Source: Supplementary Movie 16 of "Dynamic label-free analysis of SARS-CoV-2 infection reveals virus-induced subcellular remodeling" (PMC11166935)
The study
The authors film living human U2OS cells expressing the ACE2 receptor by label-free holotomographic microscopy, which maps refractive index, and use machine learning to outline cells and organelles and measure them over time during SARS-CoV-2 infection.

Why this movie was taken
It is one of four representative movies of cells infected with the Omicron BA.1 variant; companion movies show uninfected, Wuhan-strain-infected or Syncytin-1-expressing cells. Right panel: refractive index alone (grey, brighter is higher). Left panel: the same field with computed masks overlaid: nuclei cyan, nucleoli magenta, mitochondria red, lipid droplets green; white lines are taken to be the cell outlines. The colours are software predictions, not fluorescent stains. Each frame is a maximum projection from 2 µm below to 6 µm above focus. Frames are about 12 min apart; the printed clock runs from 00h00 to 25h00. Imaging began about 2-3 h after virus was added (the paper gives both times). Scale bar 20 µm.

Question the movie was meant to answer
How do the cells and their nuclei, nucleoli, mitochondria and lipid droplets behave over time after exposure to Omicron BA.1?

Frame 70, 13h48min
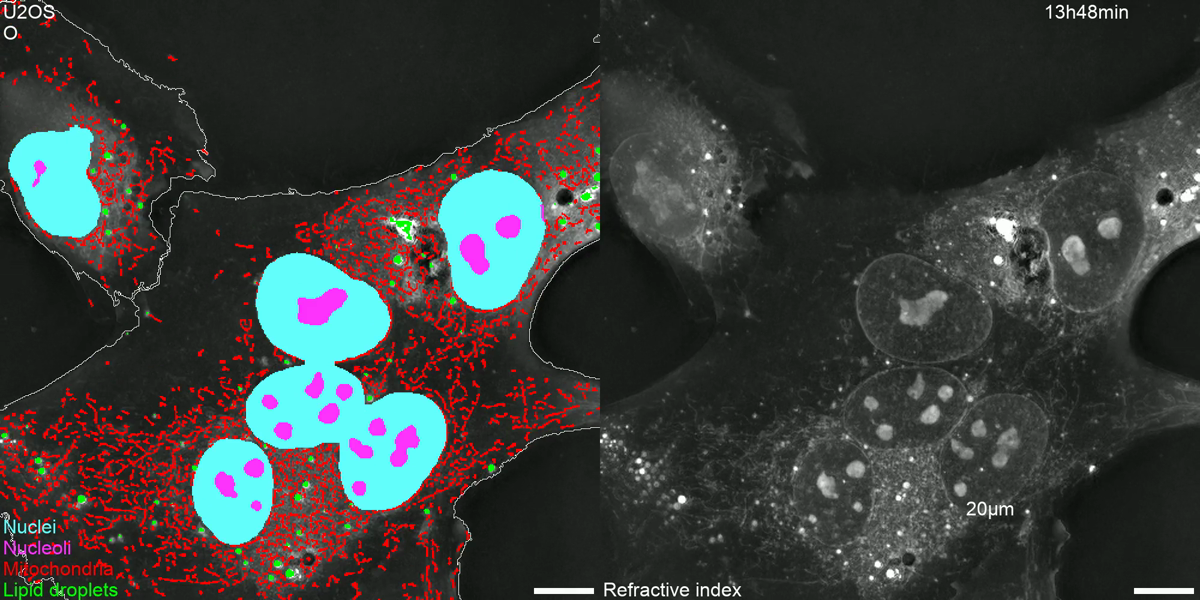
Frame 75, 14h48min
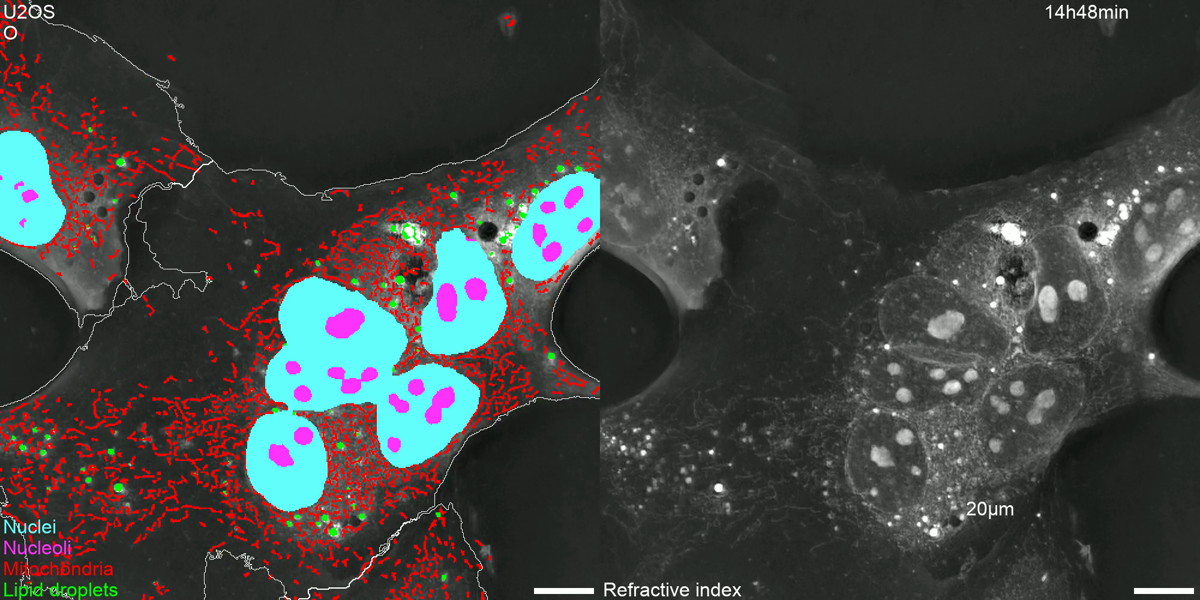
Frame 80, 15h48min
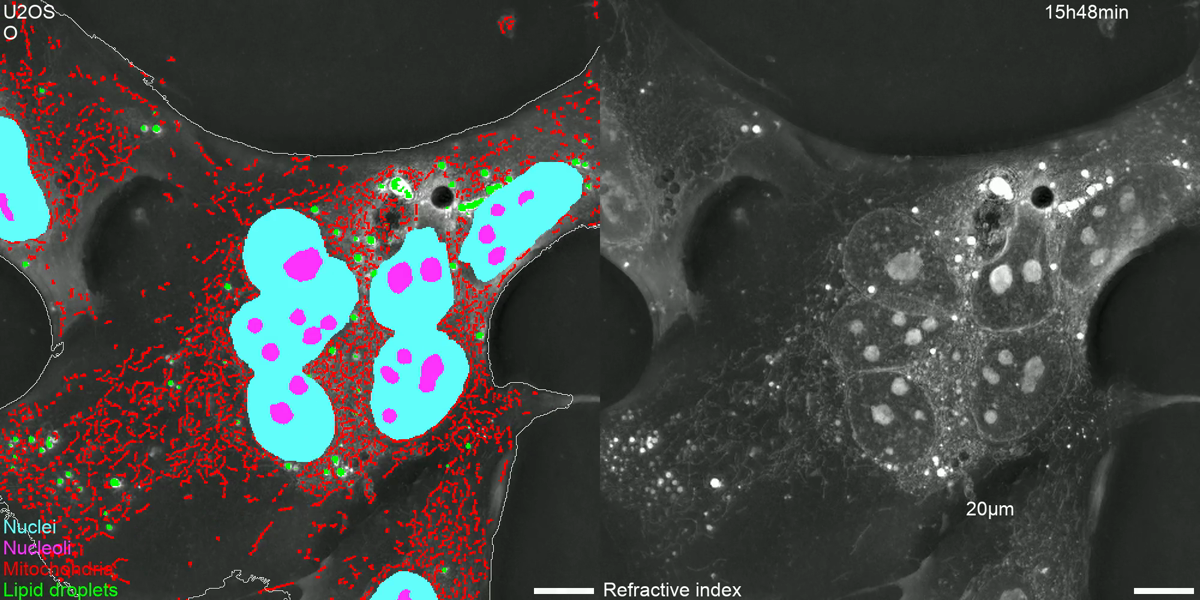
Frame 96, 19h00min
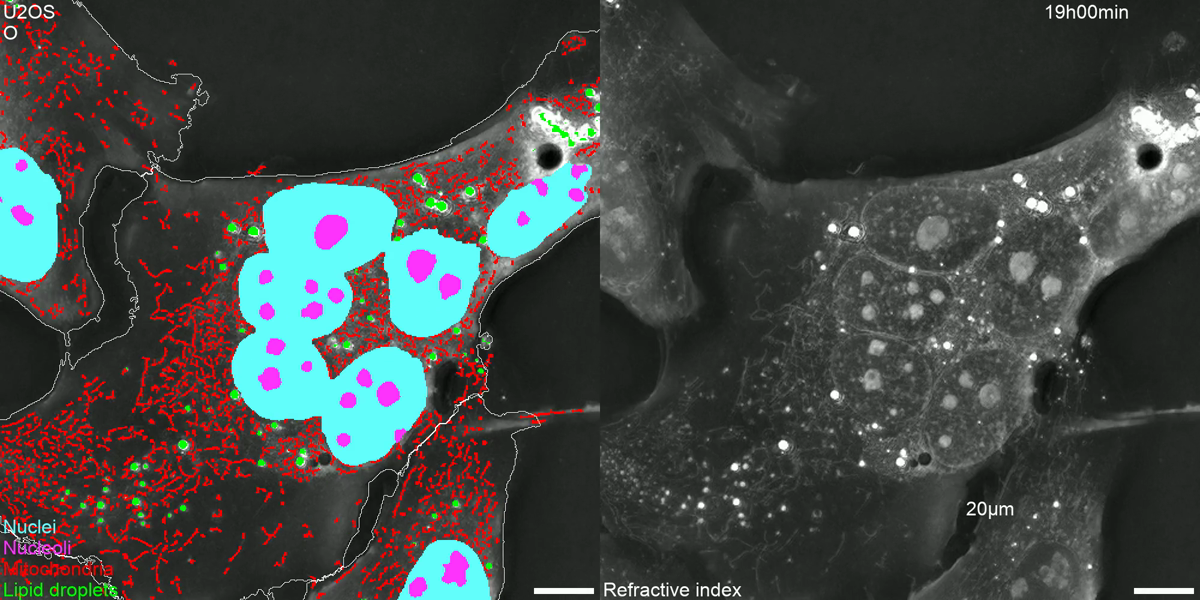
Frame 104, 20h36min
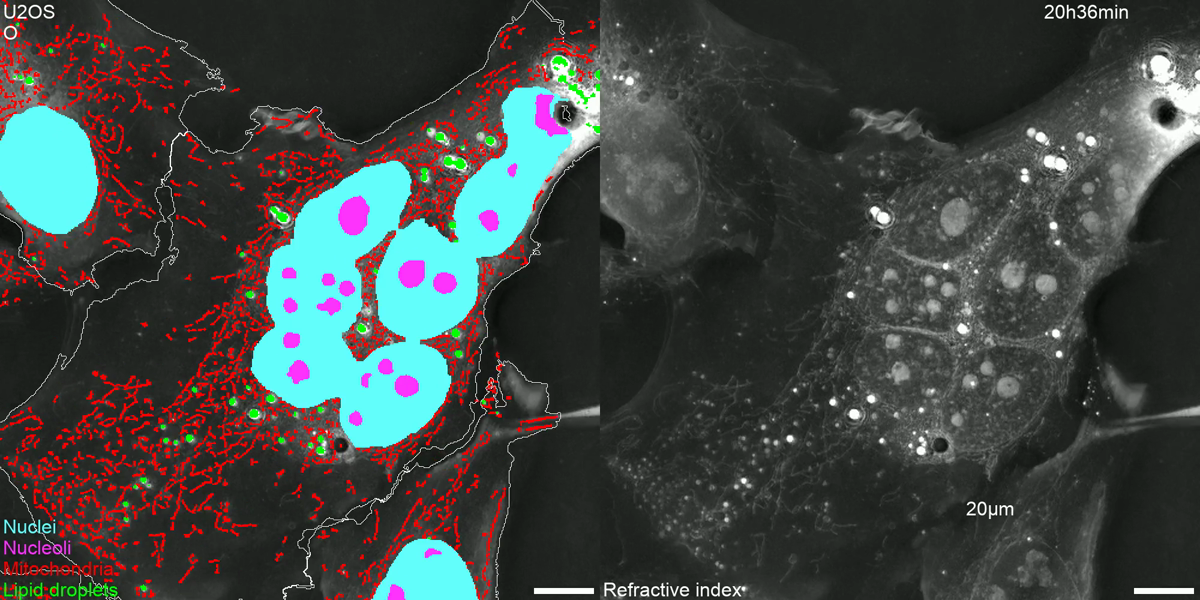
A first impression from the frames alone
Nucleoli become round in the syncytium while the touching, unfused cell keeps lobed nucleoli. Frames show irregular or lobed nucleoli in the left, upper and right nuclei early on. By 25h00 most syncytial nucleoli are smooth and nearly round, while the cell below still has a large lobed one at the same time. Established knowledge: reduced RNA polymerase I activity or altered nucleolar surface proteins can round nucleoli. Inference: a factor confined to the shared cytoplasm, such as infection or a viral product, changes nucleolar material state. Crowding, cell-cycle stage and smaller nuclear projection are alternatives. The single unfused neighbour is a useful but weak internal control.

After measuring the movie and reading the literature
Infected syncytium nucleoli become round, as paper states
In cells fused by SARS-CoV-2 many lobed nucleoli shrink into smooth balls over several hours, while cells fused without virus keep lobed ones; the source paper already says so in words, though it does not plot it.

What cannot be tested comes first: the movies carry no viral stain, no ribosomal RNA or Ki-67 signal and no depth stacks, so mechanism is open and the unfused neighbour, one cell of unknown infection state, is a weak control.

A nucleolus in these U2OS cells normally has a lobed outline. The first reader saw nucleoli turn round in an Omicron syncytium while the touching, unfused cell kept lobed ones. That is in the pixels. Between about 13 and 19 hours, area-weighted solidity in the six-nucleus syncytium rises from 0.92 to 0.95 and circularity from 0.80 to 0.90; the neighbour stays lower. All three large nucleoli followed became rounder, at different times. The change in this movie is modest once size is matched: nucleoli shrink, and large ones with circularity above 0.9 go only from 9 of 30 to 13 of 30. The mask-free contour agrees, with a dip.

The comparison across movies is stronger. In late nuclear clusters, 42 of 83 large nucleoli are round in three infected movies (one Wuhan, two Omicron) against 5 of 83 in two Syncytin-1 movies, where cells fuse without virus (nucleoli recur between frames). An uninfected, crowded movie does not round either. Fusion and crowding alone are therefore not enough, and infection is the best explanation. A two-nucleus Wuhan cell that stayed lobed for about 22 hours and rounded later makes the same point. One count runs against: by largest nucleolus per nuclear component, Wuhan gives only 2 of 14. Lone nuclei in infected movies are round in 8 of 29, close to uninfected 8 of 47, which fits the reader's fused-unfused contrast but cannot separate uninfected from early infected cells. A droplet-laden, probably infected, unfused cell still had branched nucleoli. A factor confined to the shared cytoplasm remains inference; reduced RNA polymerase I or Ki-67 can round nucleoli elsewhere, and late distress would fit too.

The source paper already states that nucleoli become denser and rounder on infection and are unaltered in Syncytin-1 syncytia, and shows it in Figs 1C and 3B. It plots only a size ratio; Figs 5 and 7 and Supplementary Figs 7-9 and 11 add no roundness measure. The finding is real and known. New here are only counts, timing, and that nucleoli gain no brightness in this movie, partly an effect of projection. In two events nuclei compacted within about two to three hours of joining an already compact syncytium, but another nucleus lagged for hours and time since infection explains it equally.

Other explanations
1. Fusion or nuclear crowding alone: about 5%. 5 of 83 large nucleoli round in Syncytin-1 clusters, though these pack more nuclei.
2. Mask, projection or tilt artefact: about 5%. RI contours agree in direction, with a dip; raw images show it. No 3D data to exclude tilt for single nucleoli; the bottom nuclei do tilt late.
3. Size effect (smaller looks rounder): part of the main-movie change. A size window leaves 0.83 to 0.88 there, 0.70 to 0.87 in Wuhan, 0.80 to 0.86 in Movie 15, and falls in all 3 virus-free movies.
4. Cell-cycle state: cannot tell, no marker; could be downstream of infection.
5. General toxicity or dying syncytium instead of a specific viral product: not separable, perhaps a third of the infection explanation.

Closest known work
Nearest: PMC11166935 (source, opened): same phenomenon, same Syncytin-1 control, qualitative only. Left as new: counts, per-nucleus timing, no gain in brightness in this movie.
PMC13144362 (opened in part): Ki-67 loss rounds nucleoli in HeLa, overexpression makes them irregular also in U2OS; no virus in passages read.
PMC10513380 (opened in part): RNA polymerase I loss or inhibition gives a single condensed round nucleolus in embryos and human stem cells; no virus in passages read.
PMC5736645 (abstract opening only): influenza NS1 represses polymerase I transcription, nucleolar stress. PMC13288618 (abstract opening only): avian coronavirus N protein enters nucleoli; no shape measure seen.

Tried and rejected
First shape script printed nothing, rewritten. Whole-movie averages judged too mixed: syncytium split from neighbour, size windows, nucleoli followed, clusters split from lone nuclei in all six movies. Tracks UL before frame 66, LR after about 108 discarded for jumping. The paper's 'denser' was not seen by grey level, but display grey levels in a projection are not dry mass. Fig. 4A's larger nucleoli were not seen for individual nucleoli (median mask area 283 to 174 px), though the paper's measure is a ratio per nucleus. Searches found no other SARS-CoV-2 paper on nucleolar rounding; the paper's reference 40 was not identified, so earlier print is possible.

